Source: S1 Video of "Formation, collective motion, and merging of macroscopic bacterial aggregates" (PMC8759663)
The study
The authors mix the chemotactic, flagellated bacterium Enterobacter cloacae (isolate Ecc1, from a pond) evenly into soft agar, film the culture at the scale of the whole dish and of single cells, and compare it with an agent-based computer model.

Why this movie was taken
It is the basic whole-plate record. Washed overnight culture was mixed into M9 minimal medium with glucose and 0.26% agar (starting OD 0.0002), poured into a large square lidded dish (given as 22 cm or 20 cm), sealed and kept at room temperature. A DSLR camera photographed the base of the dish via a mirror every 15 min. Single greyscale panel. No fluorescent label is described for the plate; brighter areas presumably hold more cells, but the paper does not say what every bright speck is, and some may not be bacteria. The printed clock runs from 3 h to 51 h; scale bar 25 mm.

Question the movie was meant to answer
How does the distribution of bacteria across an initially uniform plate change over about two days, when, and where?

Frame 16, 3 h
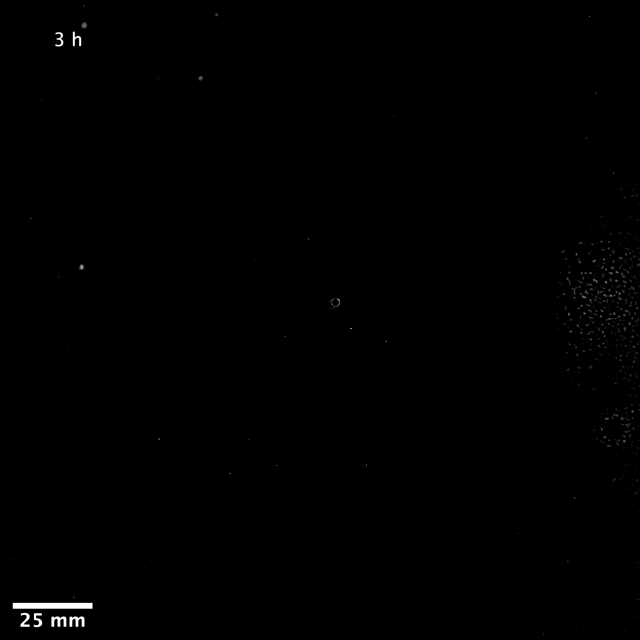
Enterobacter cloacae cells are suspended throughout a thin slab of soft agar, whose water-filled pores are wide enough at 0.26% for flagellated rods to swim through. In related enteric bacteria, rotating flagella drive runs broken by tumbles. Membrane chemoreceptors signal through CheA and CheY to make tumbles rarer when attractant is rising, so cells drift up gradients. Cells also make gradients themselves, by consuming nutrients and oxygen and, in some species, by releasing attractants such as aspartate. Glucose feeds growth here, and the sealed lid probably limits oxygen renewal. The experiment asks whether growth, consumption and chemotaxis keep an evenly seeded population uniform or redistribute it, and when and where.

The first clusters of cells are probably already forming along one side, while the rest of the population is too sparse to see. At 0 h the plate is dark apart from fixed isolated specks. From about 2 h, fine spots appear in a patch against one edge; they brighten where they lie, about 1.6 mm from their nearest neighbours, while new ones extend the patch to roughly 25 mm from the edge. Such steady positions and regular spacing favour aggregation, although condensation is not excluded. An OD of 0.0002 is roughly 10⁵ cells per ml, so visible clusters within two hours would be surprisingly early, and the clock may start some time after pouring. Darkness elsewhere means low density, not absence. The isolated specks precede any clustering, so this aggregation did not make them.

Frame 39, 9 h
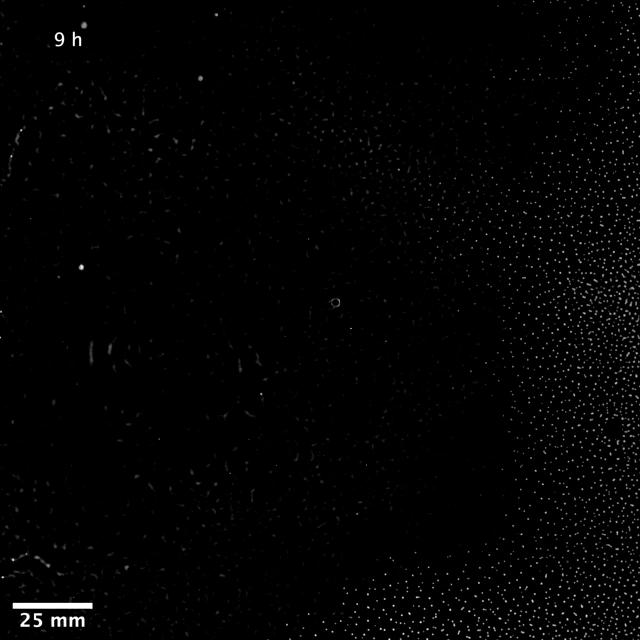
Cells along one side of the plate now appear to be gathering into aggregates, a pattern that spreads by new spots arising beyond the old ones. The clusters extend along that edge and an adjoining one, and their inner boundary moves on at about 3–4 mm per hour, from roughly 25 mm inward at 3 h to 45 mm at 9 h, without a lasting pause. Existing spots stay where they formed. Irregular, elongated specks give way to brighter, rounder ones about 1.7 mm from their nearest neighbours, and by 9 h much fainter specks and short arcs dot the rest of the plate.

In related *E. coli* and *Salmonella*, cells that secrete attractant draw neighbours into such clusters. Diffusion of a small molecule over an hour or so would suit this spacing, but no attractant is shown here. The early side may simply be warmer, thicker or better aerated.

The regular spacing, the rounding and the fixed positions make bacterial aggregation likelier than condensation, although droplets spreading over the lid are not excluded.

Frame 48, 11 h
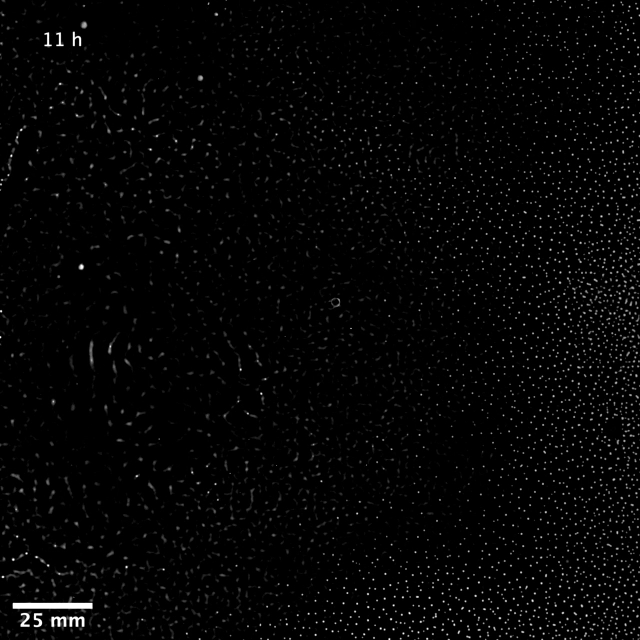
Cells across nearly the whole plate now appear to be clustering, each region on its own schedule. Faint specks in the centre and on the far side brighten gradually where they already lay, while the early clusters hold their positions. The interior therefore looks more like many local instabilities than one travelling front.

A likely cause is that each region reaches the cell density at which mutual attraction overcomes random swimming. Growth would add cells everywhere, but it would not by itself gather them into points. The gaps look dark because their signal is cut to zero, so the movie cannot say how many free swimmers remain between clusters or whether the gaps are being emptied.

On the far side, cells form short arcs and strings, more widely spaced than the early spots, and a few strings sharpen into bright points. Such beading would fit cells drawn along a ridge toward its densest places. Slight flows or unevenness left from pouring might have set the arcs. The plate-wide development makes condensation less likely still.

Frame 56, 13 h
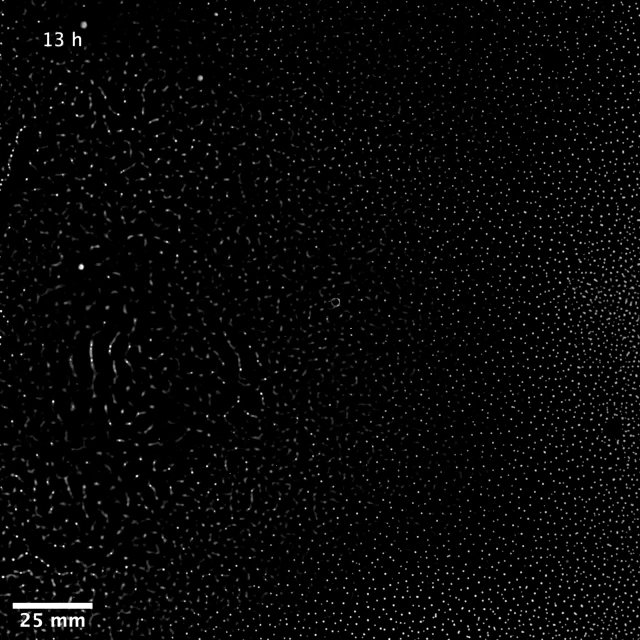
The cells are extending local aggregation across the plate. The interior that was nearly dark between the early edges and the far side now holds a field of faint, small spots, so little of the plate lacks clusters. These spots brighten where they form, with no band of cells crossing the plate, which supports many local instabilities started at different times. On the far side the process is clearly unfinished, since clusters there are still gaining in number.

On the far side, cells keep concentrating within existing strings: several short arcs develop bright points, and new faint clusters appear in the gaps around them. The longest arcs also brighten, and one lengthens, but they remain largely continuous, so beading is uneven. Probably each densest point recruits swimmers from a millimetre or two away, roughly what random swimming in soft agar could cover in two hours.

The early clusters barely change position or spacing, with no obvious wave of merging. Attraction is probably balanced there by cells swimming out, or neighbouring clusters have drained the gaps between them; cells settling in place is also possible.

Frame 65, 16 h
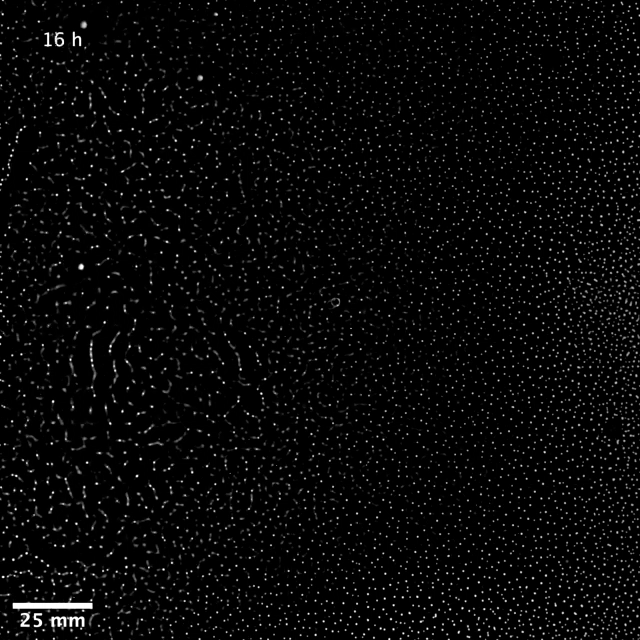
The late-starting cells on the far side are still sorting themselves into compact clusters. Over these three hours, many blurred patches and short arcs sharpen gradually into bright points where they lie, and faint clusters fill some remaining gaps. Toward the centre, more of the small spots become distinct.

The longest strings gain bright points but keep visible bridges between them. Cells midway along a string are probably pulled almost equally toward both neighbours, so their net drift is small and the bridges drain slowly. Division could also be brightening the clusters, since three hours may allow a generation or more, but growth alone would not favour points over the bridges joining them.

The early clusters on the opposite side keep their positions and spacing, with no clear merging. Such stability suggests that each neighbourhood changes quickly while clusters form, then settles, although whether the cells inside are still swimming cannot be seen at this scale.

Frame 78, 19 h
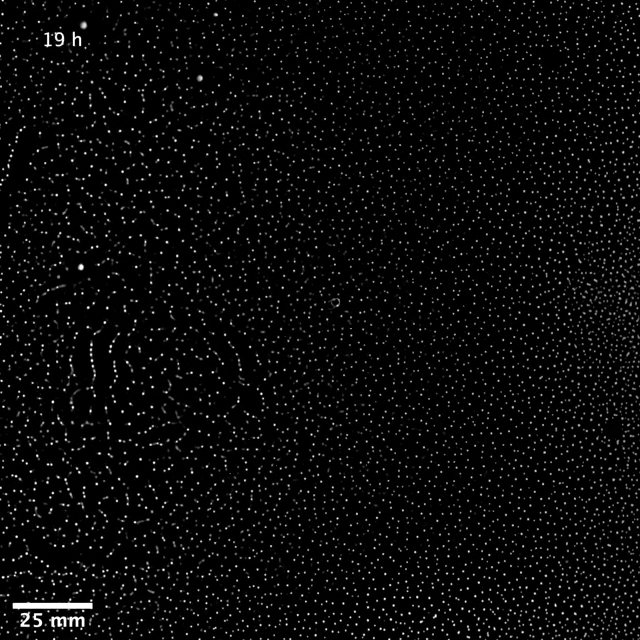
The cells in the late-starting region have now largely broken their strings into rows of separate clusters. The bridges fade gradually while neighbouring points brighten in place, so the long paired strings become beads mostly 1.3–1.9 mm apart that still trace the original curves. This supports slow draining of the bridges. Probably each string behaves as an unstable ridge: any slightly denser stretch attracts more swimmers and starves the stretches beside it, so chance differences set where the beads form. Growth alone should not empty the bridges, although local death or dispersal could contribute.

The process remains uneven. A long arc near the large bright speck stays partly continuous, and a faint new hook appears by about 17 h in a gap beside the strings, perhaps where leftover or newly divided cells reached the clustering density late.

Elsewhere, clusters hold their positions and almost none merge, so the late region is converging on the spotted state the early side reached hours before.

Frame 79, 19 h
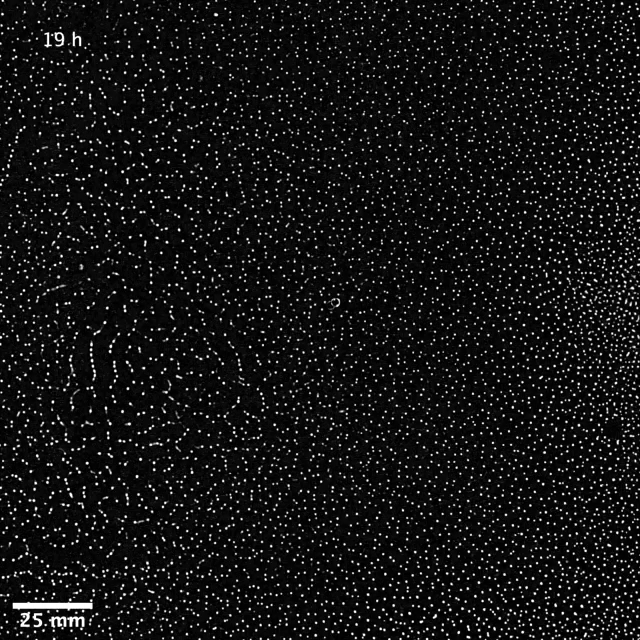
The clusters did not visibly reorganise in this interval, which is too short for the clock to leave 19 h. Spots on both the early and late sides keep their positions and spacing, and the late strings keep the same beads and bridges. Nearly every cluster looks brighter at once, and the gaps become grainier. Cells could not divide or swim into clusters that fast and in step across 20 cm, so this is most likely a change in exposure or image processing, and brightness should not be compared across it as a measure of cell number.

Several large, isolated bright specks on the late side fade or nearly vanish in the same step, while the small clusters around them persist. In a step that alters the whole image, this does not show what the specks are; but they were already present at 0 h, before any clusters, so they are not products of this aggregation. The small spots' unchanged positions fit cells held locally by attraction or by settling.

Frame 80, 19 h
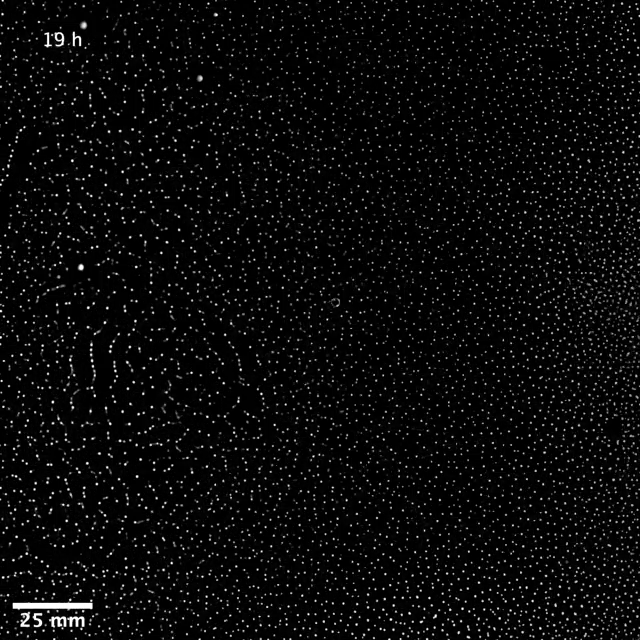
The clusters again show no visible reorganisation: spots on the early side, including the closely packed patch at its edge, keep their positions and spacing, and the late-side beads and remaining bridges are unchanged. The plate-wide brightening has almost entirely reversed, leaving the image about a tenth brighter than before it, with faint grain in the gaps. Cells could not disperse or die in step within less than an hour, so it was an imaging flicker and says nothing about cell number.

The large isolated specks on the late side have returned where they were, so they too were affected only by the imaging.

What carries through is the cluster lattice itself. Cells probably exchange little between neighbouring clusters over this time, either because each local attractant peak holds its swimmers or because many cells have stopped moving. In another study of *E. cloacae* in soft agar, aggregates were described as groups of nearly immobilised cells (PMC6098138), but this interval is too short to separate the two.

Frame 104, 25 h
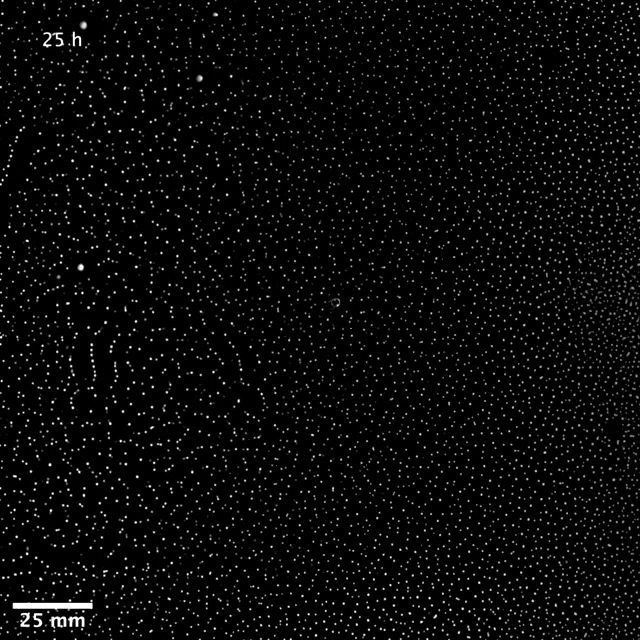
The late-side cells are finishing their collapse into separate points, and clusters there and toward the centre have begun to merge in pairs. The last bridges mostly fade: the long arc near the large bright speck, partly continuous at 19 h, is now a row of distinct beads about 1.6 mm apart. Close neighbours then creep together at roughly 0.1 mm per hour and fuse. Some 50 fusions can be followed in these six hours, about twice as many as clusters that simply fade. The fused clusters are about 15% brighter while their neighbours hold steady, so cells are being pooled, not just lost. A typical cluster shifts only about 0.1 mm, which suggests that attraction moves whole clusters only across a couple of millimetres. Models of bacteria that secrete their own attractant coarsen by merging too (PMC3789734), though no attractant is shown here.

On the early side almost no clusters merge, despite their close spacing, so proximity alone is not enough; perhaps cells there have lost more of their motility. The packed patch at that edge dims by about a tenth while clusters just inland of it do not, which may mean that its cells are beginning to leave or that lighting is uneven.

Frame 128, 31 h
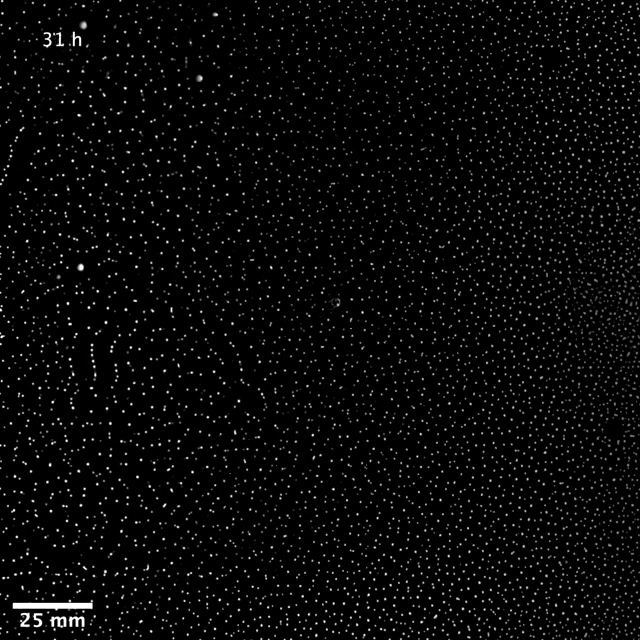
The cells on the late side and toward the centre are now pooling steadily by merging of neighbouring clusters, while the early-side lattice stays still. More than a hundred pairs close a gap of a millimetre or two over many hours, pass through a short doublet stage and become one rounder, brighter cluster; smaller numbers of weak clusters fade where they lie. Late-side clusters thereby fall by about a tenth in six hours, and those toward the centre by slightly more. This fits slow coarsening, in which the attractant peaks of two close clusters overlap and cells on their facing sides drift toward each other. Because whole clusters travel, at least some of their cells must still be swimming, or have regained motility; growth at the facing edges alone would not empty the outer ones. Clusters without a close partner scarcely move.

On the early side, hardly any clusters merge, and spots keep their places and spacing. The packed patch at its edge dims by another seventh or so while clusters just inland do not, so a uniform exposure change is an unlikely cause, though uneven lighting remains possible. Cells there may be slowly leaking out as nutrients, oxygen or attractant run down, but no spread into the gaps is visible, so dispersal is unproven.

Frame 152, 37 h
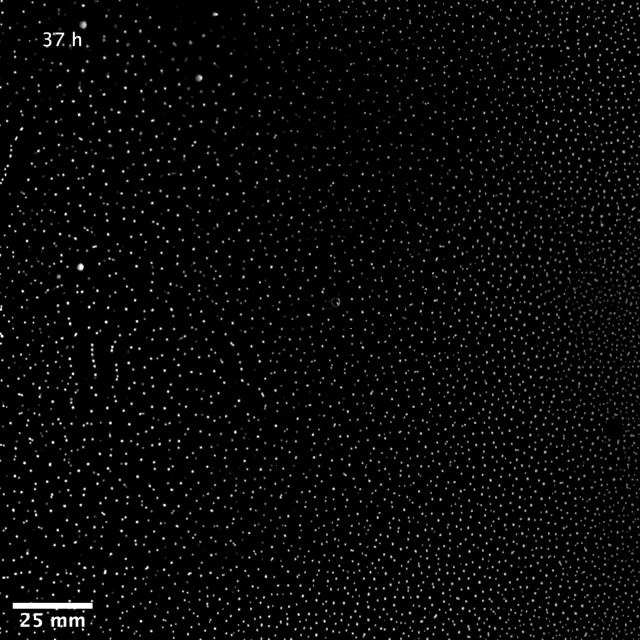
The cells on the late side and toward the centre keep merging, but fading of weak clusters now removes more of them than fusion does. Well over a hundred pairs again draw together and fuse, while roughly two hundred clusters dim away where they stand, most of them toward the centre. The curved string toward the centre keeps fewer beads, and late-side clusters fall by about a further seventh. Both routes pool or release cells: overlapping attractant peaks probably pull close pairs together, while a weak, isolated cluster may no longer make enough attractant to hold its swimmers.

On the early side, nearly every cluster keeps its place and neighbours for six hours. The packed patch at its edge keeps dimming, by about 15%, while clusters just inland hold their brightness, so slow loss of cells from that patch is becoming more plausible, although uneven lighting would look similar. The rest of the lattice is probably held by balanced attraction and swimming, or by cells that have become immotile as nutrients or oxygen run down.

Near the late-side corner, a group of clusters turns softer and dimmer in place. Cells may be starting to disperse there, but local fogging of the dish would look similar.

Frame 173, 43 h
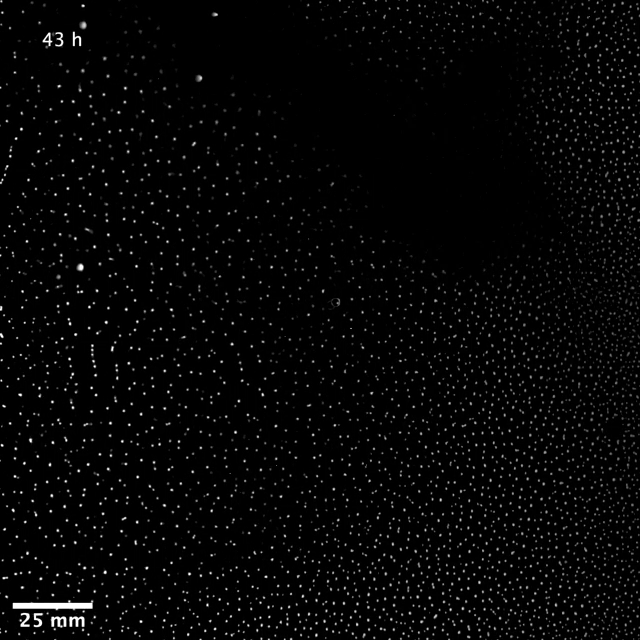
The cells are abandoning the clustered state in a spreading region, ending the long phase of slow merging there. Clusters between the plate centre and the early side begin fading by about 39 h, leaving a small cleared patch by 40 h. Its edge then advances several millimetres per hour and joins a second dimming region near the late-side corner. Individual clusters dim over about two and a half hours, most steeply within the middle hour, where they stand, while those beyond the edge keep their lattice.

Probably attraction collapses, perhaps as oxygen, glucose or attractant runs low, and swimmers spread too thinly to see; lysis would look similar. In another *E. cloacae* study, aggregates disintegrated several hours after forming and the cells evened out across the plate (PMC6098138), which favours dispersal. Simple diffusion from one point seems too slow for this advance, so either neighbouring clusters relay the change or each reaches a threshold on its own schedule. The packed early-edge patch survives, though much dimmer than at its peak, so cluster age alone does not set the order.

The corner softening I thought might be fogging now looks like early dispersal, since large unidentified specks there stay bright. On the late side, outside the cleared region, pairs of clusters are still merging.

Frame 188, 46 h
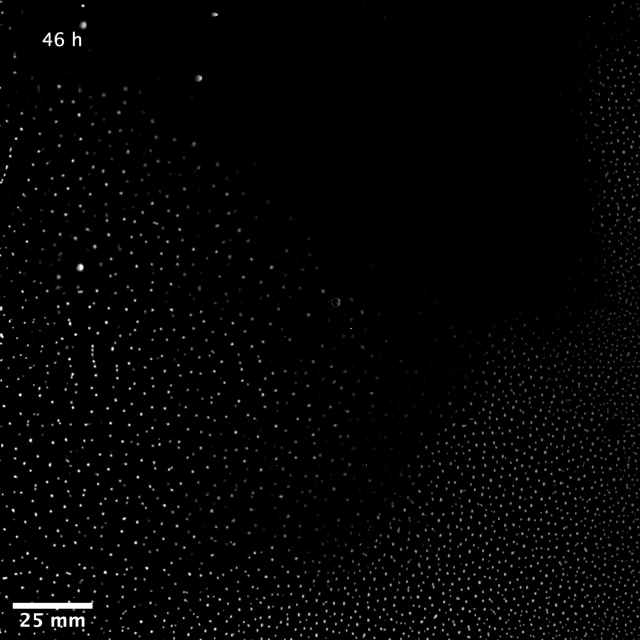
The cells are giving up their clusters over a much larger area, and the collapse no longer looks like one advancing edge. Up to about 45 h the cleared region grows by several millimetres per hour toward the early side and the centre, erasing an island of clusters along the adjoining edge. Then clusters well ahead of it dim almost together, opening a tongue tens of millimetres long through mid-plate within about an hour.

That favours neighbourhoods reaching a threshold on their own schedules, probably as oxygen or another shared resource runs low, over a strict cluster-to-cluster relay. A relay could still act locally.

On the tongue's late-side flank, many clusters look softer and broader while fading in place. This fits swimmers leaking outward after attraction weakens better than lysis, though any released cells are too dilute to see. The finer-spaced lattice on its other flank stays crisp. Large unidentified specks inside the cleared area persist, arguing against fogging.

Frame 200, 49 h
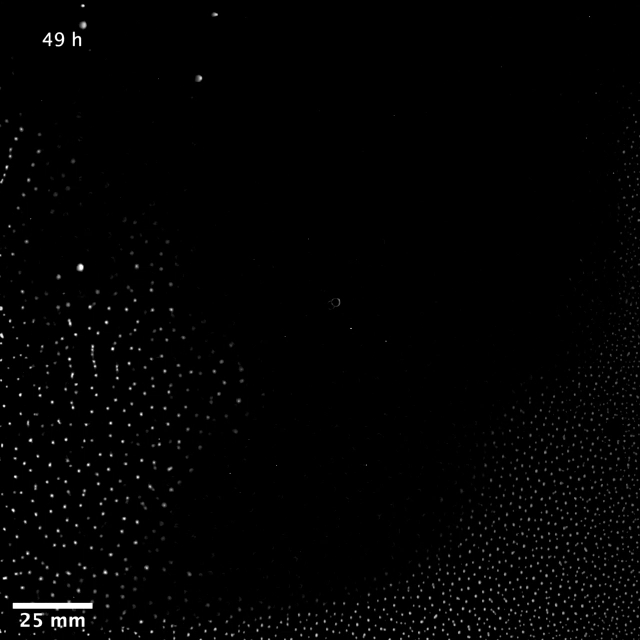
The cells have now given up their clusters across most of the plate, leaving two populations joined only by a thin strip along one edge. The mid-plate tongue empties first. The late-side clusters then dissolve fast, their boundary retreating some 20–45 mm in three hours, most where it borders the tongue, whereas the closely spaced early-side lattice loses only about 10–20 mm. The packed early-edge patch has now faded almost completely.

Late-side clusters soften and broaden before vanishing in place, which again suggests swimmers leaking out once attraction fails. Early-side clusters mostly just dim, perhaps because smaller ones hold fewer cells. A separate gap also opens around the large unidentified speck, ahead of the main boundary, supporting local thresholds over a single relay.

No clusters visibly re-form in cleared areas, so the attractive state has probably ended there rather than paused. Most survivors lie toward the dish margins, so oxygen leaking in there might prolong clustering, but one margin is already largely empty.

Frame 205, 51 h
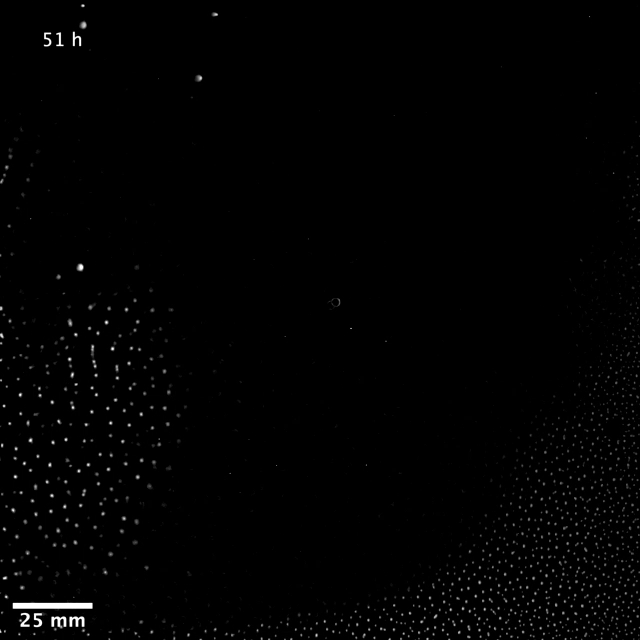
The cells keep abandoning their clusters, so the last late-side population shrinks toward the dish margin. In little over an hour its inner boundary retreats by up to about 20 mm where it bulged toward the centre, but by only about 5–10 mm along most of its length, and the group around the large unidentified speck is nearly gone. Here the outermost clusters soften and fade first, in sequence, while those a few rows behind stay crisp. The closely spaced early-side lattice loses about 4–8 mm along most of its edge, so the two retreats now differ less than before, and the strip linking the two populations is barely visible.

In this time a small molecule would diffuse only a few millimetres, so one spreading signal does not easily explain the fastest part of the late-side retreat. Either neighbours relay the collapse or a graded resource, perhaps oxygen, crosses a threshold progressively. This orderly sequence fits both.

Cleared areas form no new clusters, so aggregation on this plate was probably transient. Whether the cells there have dispersed alive or lysed remains unseen.

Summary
*Enterobacter cloacae* cells grow and swim through soft agar. Mutual attraction, probably through a secreted chemoattractant as in related *E. coli* and *Salmonella*, appears to gather them once local density is high enough, although the movie shows neither the attractant nor swimming. At 0 h the plate is blank; from about 2 h spots form along one side. By 9 h that side holds a lattice of clusters, and by 11–13 h faint clusters arise across most of the plate. On the far side cells first form arcs and strings at 11–16 h, which break into beads by about 19 h. From then until about 37 h close clusters on the late side and toward the centre creep together and fuse, about 300 times in all, while others fade; the early side scarcely changes its lattice. From about 39 h clusters begin dissolving between the centre and the early side, and the loss spreads unevenly. By 51 h two dwindling populations remain, near opposite margins. Declining oxygen, glucose or attractant probably ends the attraction. Dispersal is likelier than lysis, as reported for another *E. cloacae* culture (PMC6098138), but unproven here.

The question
The movie answers the question largely. An apparently uniform population becomes a plate-wide array of clusters, which coarsens by merging and then disappears region by region. The 3, 16 and 19 h frames show clustering earliest along one side and latest on the opposite side, where strings become separate spots. Between 19 and 37 h, pairs pass through doublets into single clusters. The 43 h frame shows a cleared zone spreading between the centre and the early side, and at 51 h most of the plate is empty of clusters. Timing and place are clear, except that the clock may not start at pouring. Brightness is not calibrated cell number and the gaps read as zero, so where the dispersed cells go, whether they live and what triggers each transition remain unknown.

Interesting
1. Neighbouring clusters merge on the late side and toward the centre but hardly at all on the early side, although early clusters lie closer together (mean spacing about 2.5 mm throughout; late side about 3.6 mm at 19 h and 5 mm at 51 h, after merging and loss). I am confident of the fusions, which close at about 0.1 mm per hour, and much less of why they are regional. Cells inside early clusters may be less motile. Tracking single labelled cells inside clusters of each region, and a non-chemotactic mutant, would test this.

2. Collapse does not follow order of formation: it starts between the centre and the early side. From 46 to 49 h the late-side boundary retreats faster (about 7–15 mm per hour) than the early one (about 5), but the difference narrows by 51 h. I am confident of the pattern, less so that a resource threshold causes it. Oxygen-sensor films, added glucose and venting could separate causes, and a barrier in the agar would test for relay.

3. Late-side clusters broaden before disappearing at the end, whereas early-side ones mostly dim at constant width. The first fits cells leaking outward; I am moderately sure of that, less of their fate. Mixed fluorescent strains, photoconverted clusters and viability staining would test this.

